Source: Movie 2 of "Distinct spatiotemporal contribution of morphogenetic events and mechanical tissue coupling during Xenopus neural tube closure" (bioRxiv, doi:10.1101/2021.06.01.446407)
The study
The authors film living Xenopus laevis embryos during neurulation, track single cells, and ask how cell behaviours in the neural plate, and the neighbouring surface ectoderm, contribute to closing the neural tube.

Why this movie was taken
It is part of the basic description of cell behaviour; no knockdown or drug is mentioned for it. Embryos carried a fluorescent histone to mark nuclei (RFP in the text, GFP in the legends) and were imaged from about stage 12.5-13 over the dorsal half by confocal microscopy (10x, 50-60 planes 8 µm apart). The movie is a single panel showing no raw fluorescence: each spot is a tracked neuroepithelial cell (Imaris, manually corrected) on black. Colour gives cell generation; no key is printed, but all spots start purple, so red presumably marks cells born by division during filming. Frames are 3 min apart. No clock, scale bar or orientation label is visible in the frames seen.

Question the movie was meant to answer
When and where do neural plate cells divide during the recording, and does this differ between regions of the plate?

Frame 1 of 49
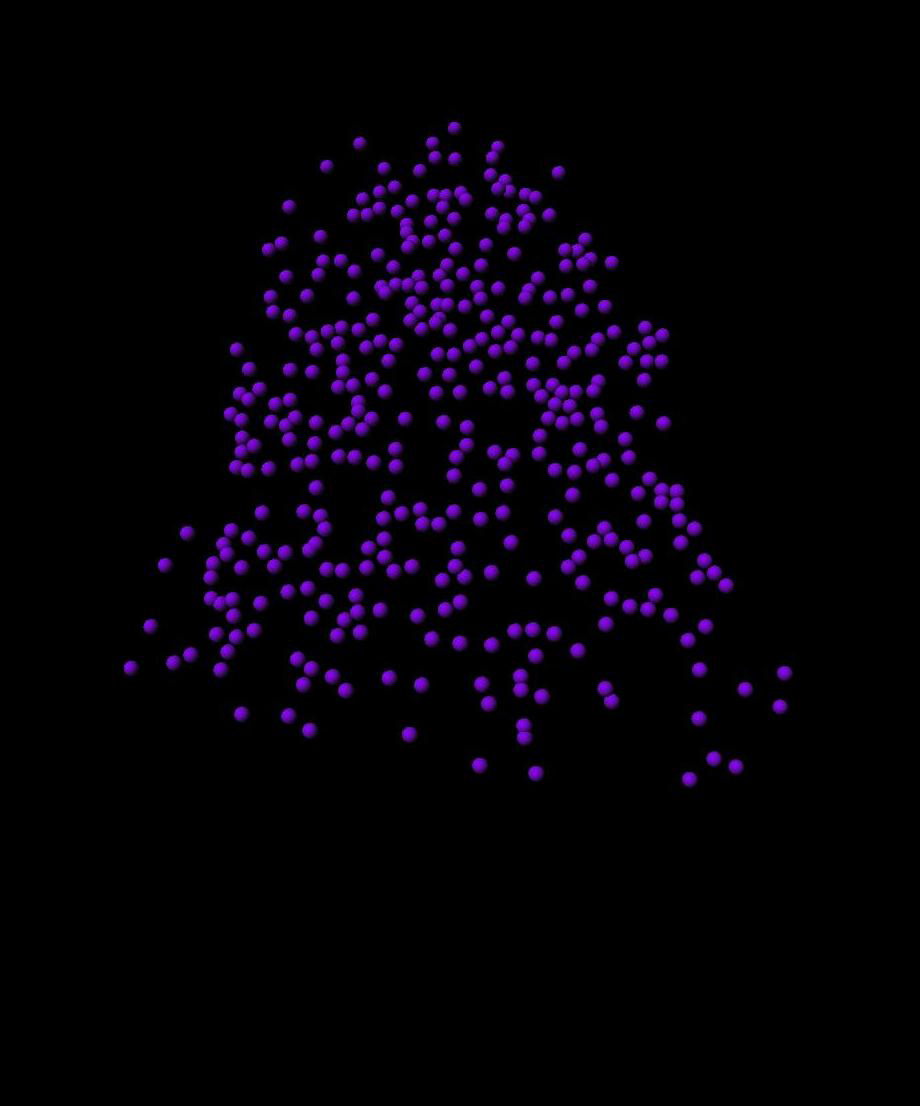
The Xenopus neural plate is a sheet of dorsal ectoderm, with a superficial epithelial layer over deep cells, that must narrow, lengthen and fold into the neural tube. In other work, mediolateral intercalation drives the narrowing and lengthening, and apical constriction, together with deep-cell movements, bends the plate and raises its folds. Division adds cells but also has a mechanical cost: a mitotic cell rounds up and remodels its cortex and junctions, so it probably cannot constrict or intercalate normally for those minutes. Where and when cells divide could therefore affect both tissue growth and shape change, and lineage tracking tests whether plate regions differ.

At about stage 12.5-13 the plate should still be broad and open, and roughly 350 tracked neuroepithelial cells here occupy a wide field that flares toward one end. The authors' companion movie of the same tracked plate labels the narrower half caudal and the flared half rostral, so the flare faces the head. Cells lie closer together in the caudal half and more sparsely rostrally, though incomplete tracking or the curvature of the embryo could contribute. Every cell belongs to the starting generation, which is where the count begins and not evidence of quiescence; close pairs could be neighbours, cells at different depths, or sisters from divisions before filming.

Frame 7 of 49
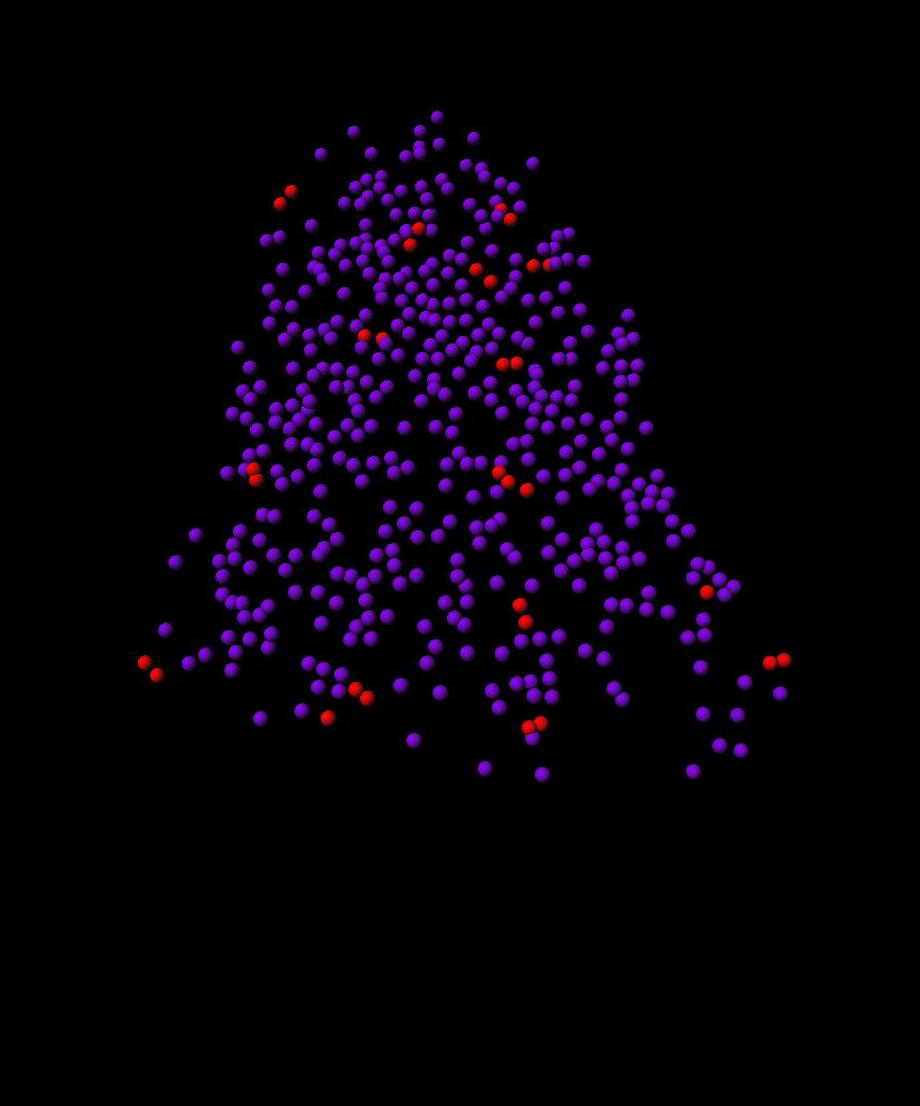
Neuroepithelial cells are now dividing one by one across the plate while its caudal half has already begun convergent extension. About 16 divisions appear among roughly 400 tracked cells in 18 minutes, the first three by frame 2, so only a few percent of the cells have contributed daughters. Divisions occur in the dense narrow part, near the middle, along the flanks and at the flared end, and no mitotic wave crosses the plate. Several first appear together at frame 4, but numbers are too small to call this synchrony or a regional bias.

Most daughters remain close together, with no consistent pair axis, so these divisions show no sign of being oriented to lengthen the plate. Isolated daughters and brief losses of one sister are probably tracking gaps, not cell death; new starting-generation tracks also appear, so total spot number cannot measure proliferation.

The caudal half loses about 7% of its width and gains about as much in length, while the rostral half narrows only about 4% and does not lengthen. The narrowing looks one-sided because the plate also tilts slightly, its caudal tip swinging sideways. With so few births, cell rearrangement is the likelier driver.

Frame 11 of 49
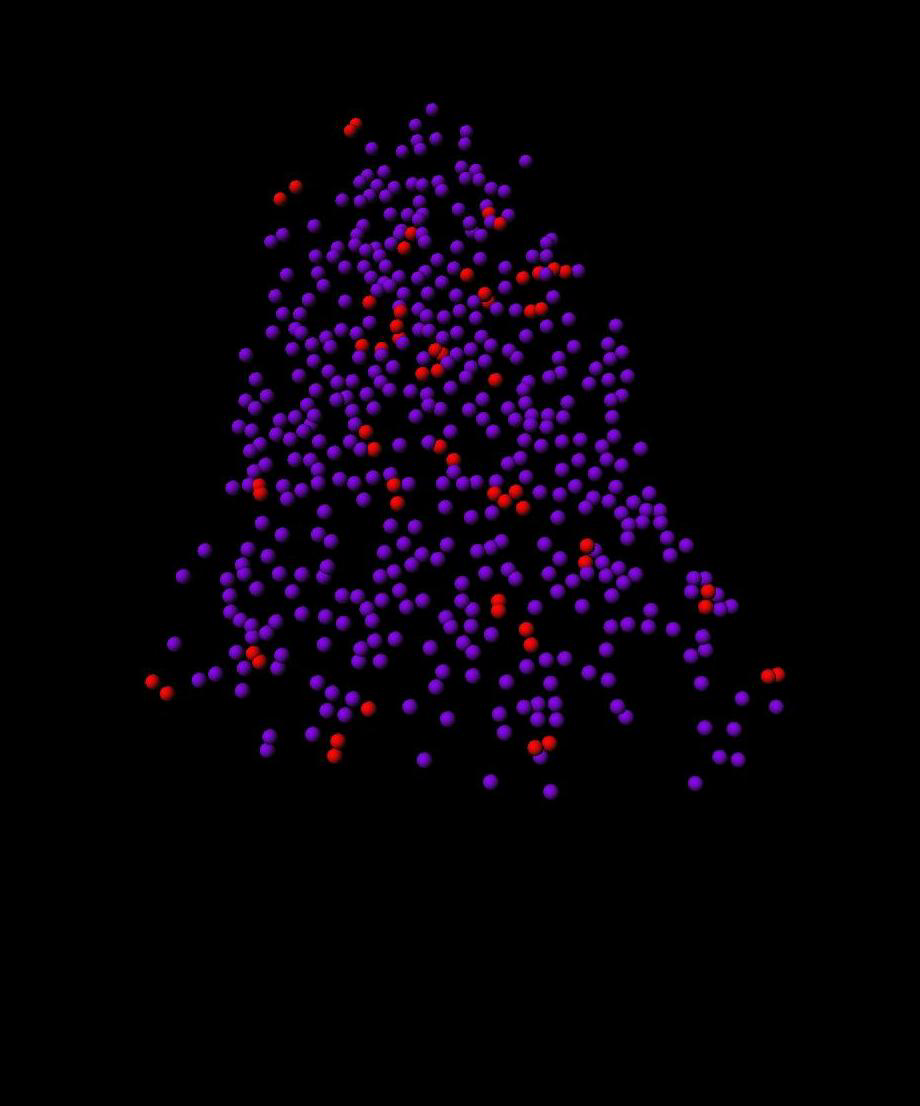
Division continues in scattered neuroepithelial cells: roughly 15 new families appear in 12 minutes, almost as many as in the first 18, although counts this small do not establish a faster pace. Most arise together around frames 9 and 10, with a cluster in the dense caudal half, where several cells within a few cell diameters divide within minutes of each other; fewer arise toward the flared end. Neighbours may share cell-cycle timing, but one brief cluster, about ten families caudally against five rostrally, is not yet a regional rate difference.

New sisters start almost touching and part over the next frames, as expected after anaphase. In the middle of the plate most new pairs align with its long axis, which qualifies my earlier statement about pair orientation, whereas several in the dense part lie crosswise.

The caudal half narrows by about 4% and lengthens by about 7%, while the rostral half narrows by only about 2%, hardly lengthens and is carried headward almost as a block. Convergent extension is therefore concentrated caudally, probably driven mainly by intercalation, since few cells have divided.

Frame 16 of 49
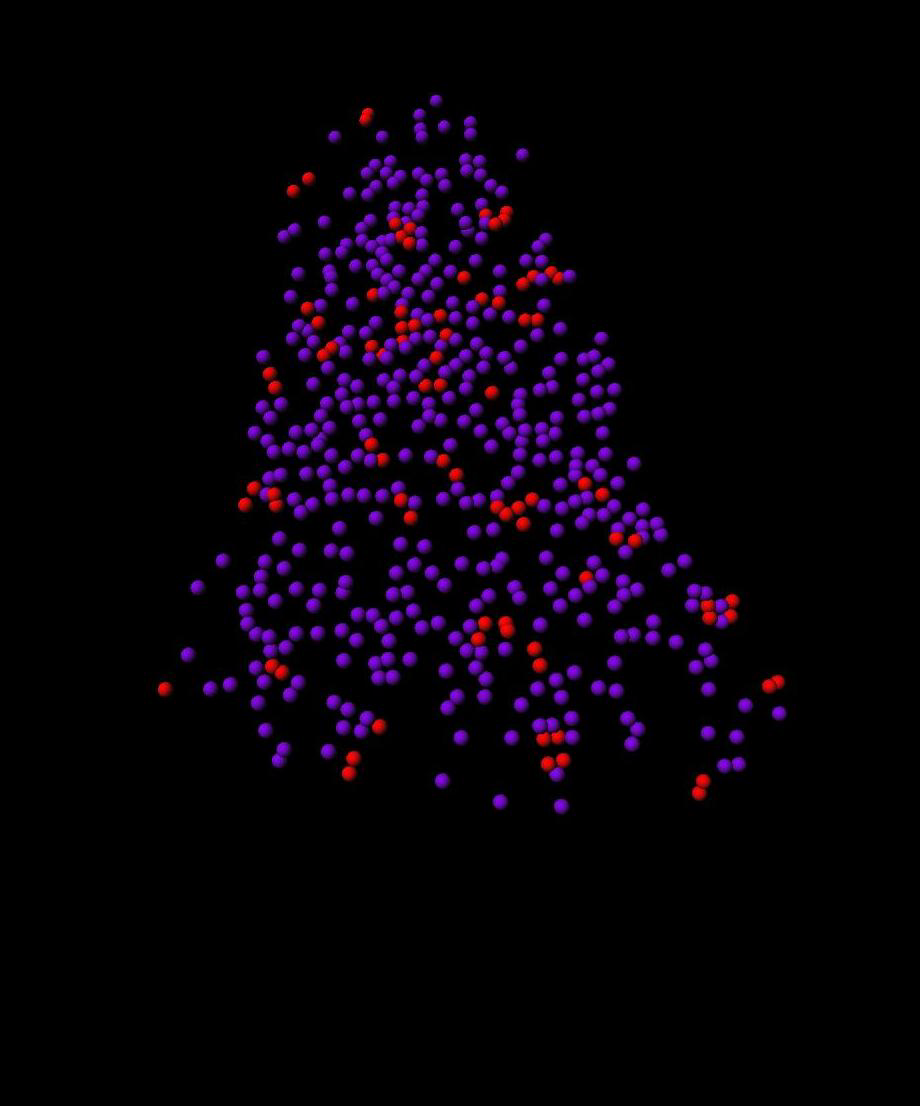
Division in the neural plate continues one cell at a time at about the same pace, with roughly 14 new families in 15 minutes, nearly half of them appearing at frame 13. They are no longer concentrated in the dense narrow part: more than half arise along the two flanks, and a few lie near the narrow end and at the flared end, with caudal and rostral halves contributing about equally. The earlier cluster therefore looks local and brief, not a sign of a lasting hot spot. The flank excess is suggestive, but the numbers are small. No daughter has divided again, including those born more than 35 minutes ago, so their cycle is probably longer than that.

Convergent extension of the caudal half is clearer: it loses about 8% of its width and gains about 8% in length. The rostral half narrows by about 4% and keeps its length, so the plate as a whole lengthens by only about 3%. This fits other work in which convergent extension is strongest in the posterior neural plate. With perhaps a tenth of cells having divided, rearrangement remains the likelier driver.

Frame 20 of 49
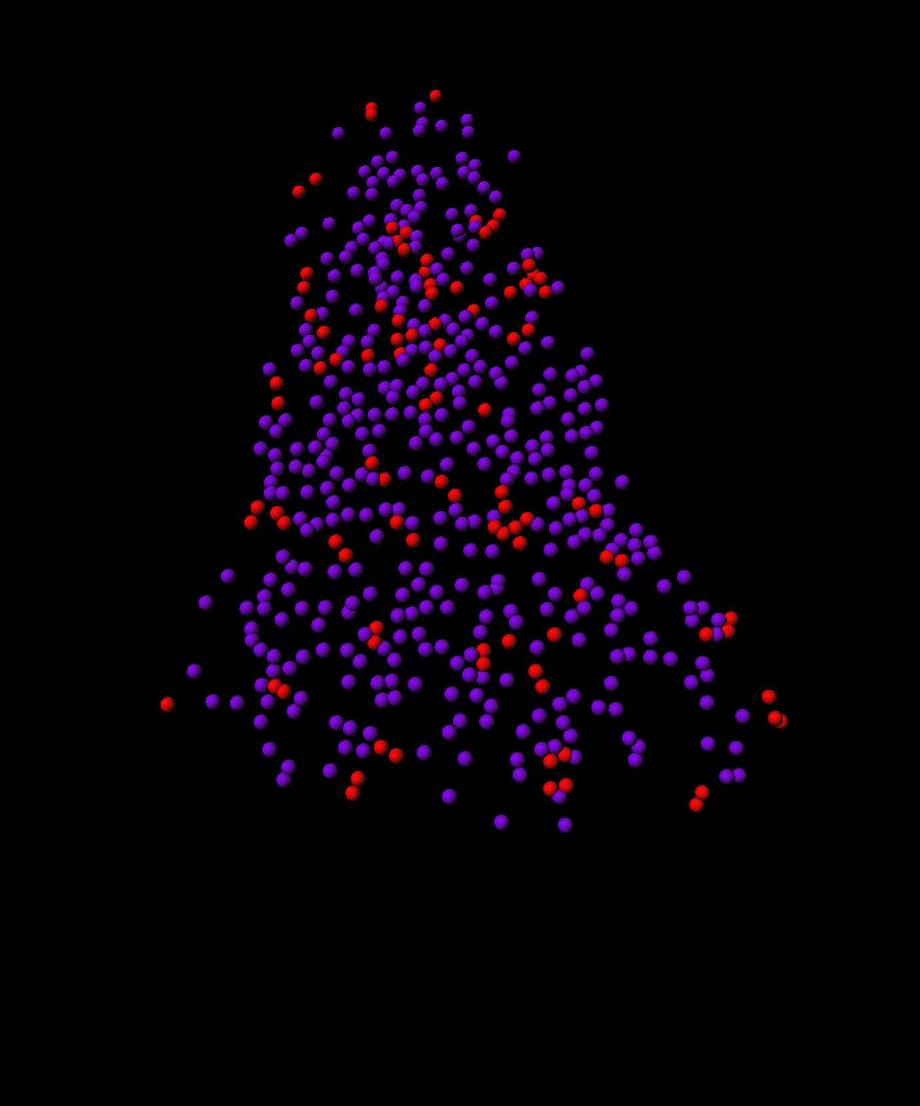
Neural plate cells keep dividing singly, adding about nine families in 12 minutes, a pace not clearly different from before. Three begin at frame 17 in the middle and toward the flared end; most of the next ones lie in the narrow half, so no region has stopped dividing. Several new pairs arise beside older families, including one on a flank and one at the flared edge. This could reflect neighbours of shared ancestry keeping similar cycle timing, though chance could also produce it. The oldest daughters, now about 48 minutes old, have not redivided.

Most new sisters separate along the plate's long axis, now including pairs in the narrow half. Oriented spindles or tissue strain might align them, but so few divisions would add little elongation.

The narrow half loses another 6% of its width while the plate lengthens by about 3%; the flared end barely narrows. Such regional convergent extension still points to intercalation as the likely driver.

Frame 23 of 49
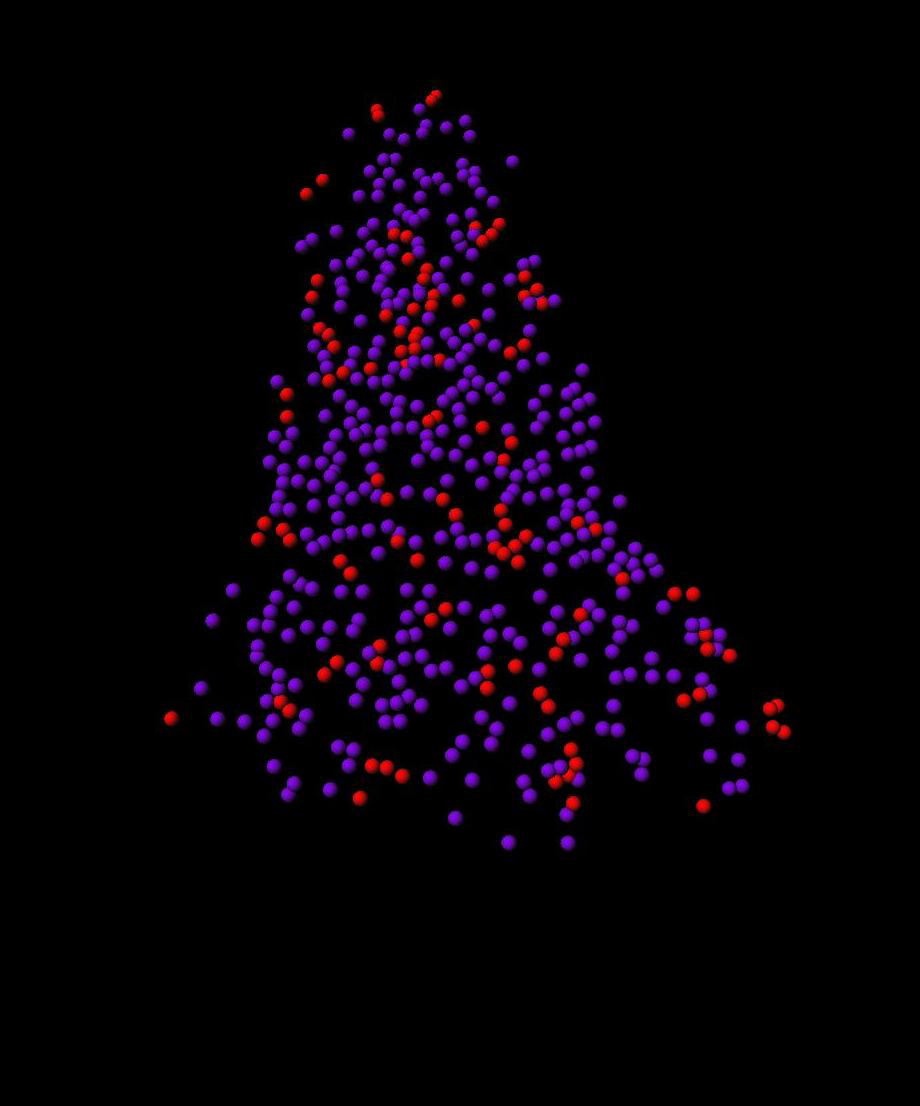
The caudal half of the neural plate is converging and extending while most new divisions occur elsewhere. Cells near its tip barely move, and each level farther along is carried increasingly toward the flared end; beyond mid-plate, the cells shift almost together. The caudal half thus gains about 5% in length as it loses about 5% in width, an exchange expected from intercalation within a roughly constant area. The rostral half is probably pushed ahead, toward the head, although embryo rotation could add to the shift.

About seven to nine families appear in nine minutes, a similar pace, but about six lie in the rostral half or on its adjoining flank, the reverse of the cluster at frames 9 and 10. With so few divisions per interval, such swings between halves need no more than chance. Their pairs lie lengthwise, oblique or crosswise, which weakens the long-axis bias I noted. The oldest daughters, about an hour old, have still not divided.

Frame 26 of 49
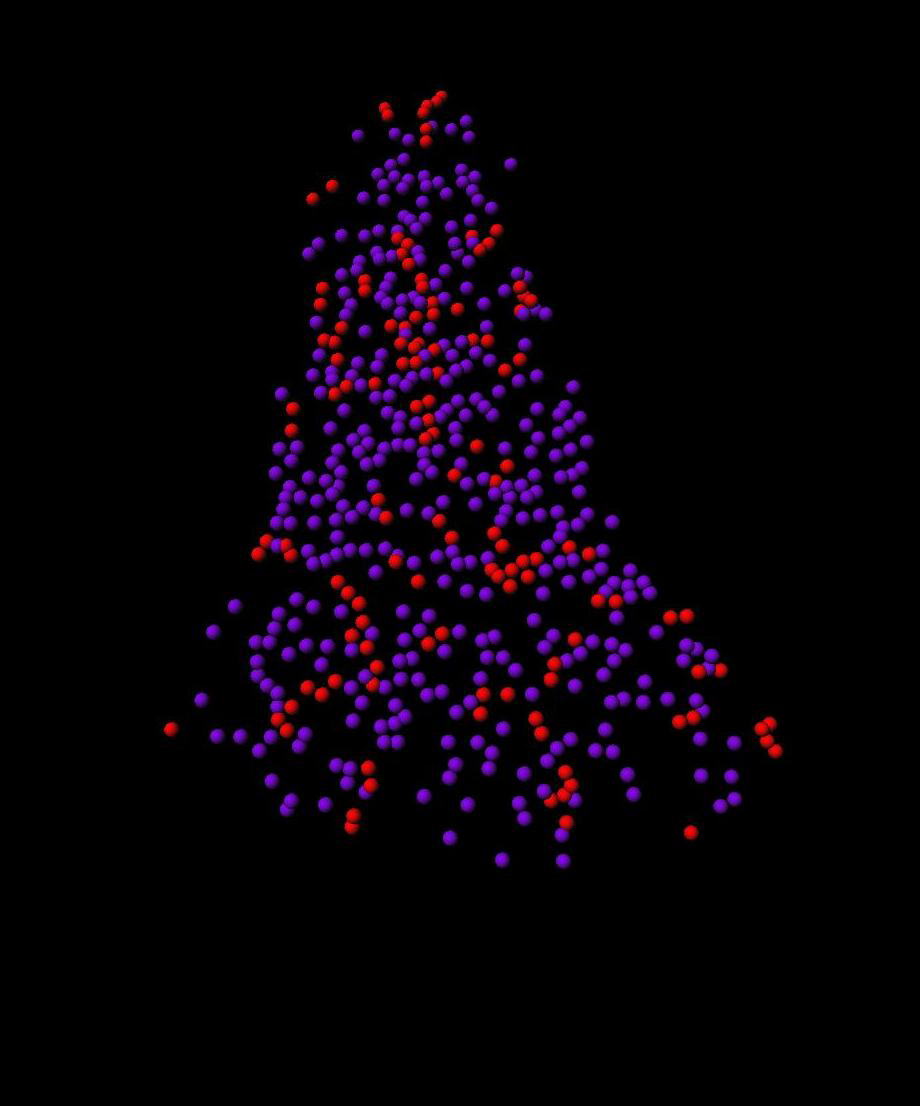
Neural plate cells keep dividing in both halves, and some of the new families arise beside older ones. Of roughly eight to eleven new families in nine minutes, two extend an older pair into a chain of six daughters in the flared half, one joins a mid-plate patch that now holds about seven daughters, and one appears next to a pair at the narrow tip. Such groups suggest that neighbours share cell-cycle timing, but as daughters spread through the plate, undivided cells also lie close to earlier families, and the newly dividing cells are no closer to them than the undivided cells are. The groups are therefore not evidence of a local cue or of shared ancestry. Neither half has become quiescent, and daughters more than an hour old have not redivided.

Several new sisters separate lengthwise, but others lie obliquely, so the axis bias stays weak.

Convergent extension continues in the same region: the caudal half loses about 5% of its width and gains about 5% in length, while the rostral half shifts almost as a block, narrowing only 1-2%. Since both halves contain dividing cells, division alone does not explain the difference.

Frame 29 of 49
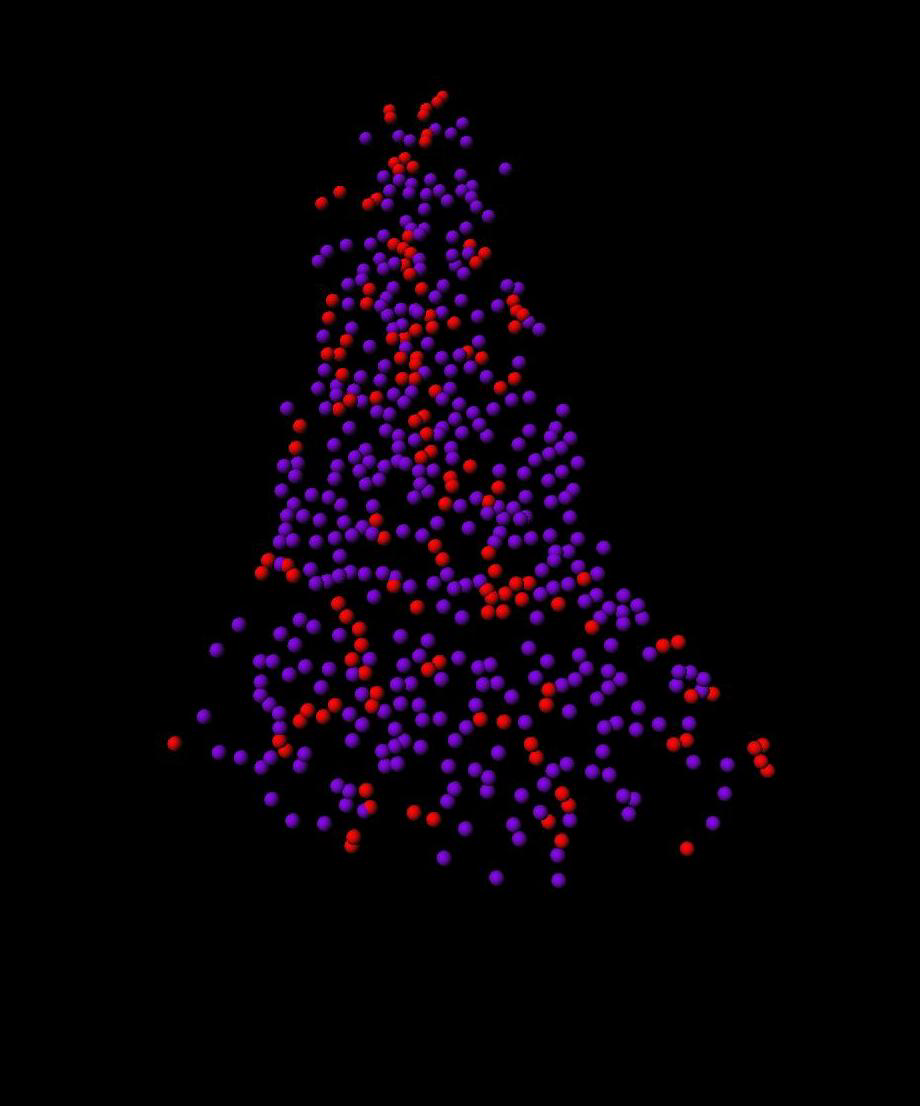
Division in the neural plate continues in both halves, with slightly more births caudally, while the caudal half keeps converging. About six to eight families appear in nine minutes, a pace not clearly different from before. Four or five start at frame 27, and three arise near the narrow tip, where two neighbouring mothers divide within about six minutes and leave a tight group of four daughters. Another joins an older family farther along the midline. These local groups are as frequent as scattered, independent divisions would produce. A lone cell at the flared end also divides, and its sisters part crosswise within one frame. Daughters up to about 80 minutes old have still not redivided.

The caudal half loses another 5% or so of its width, up to about 8% near its tip, and gains about 5% in length. Beyond it, cells move almost as a block, narrowing only about 2%. So few divisions cannot produce this change directly, so intercalation remains the likely driver, and evidently continues alongside scattered mitoses.

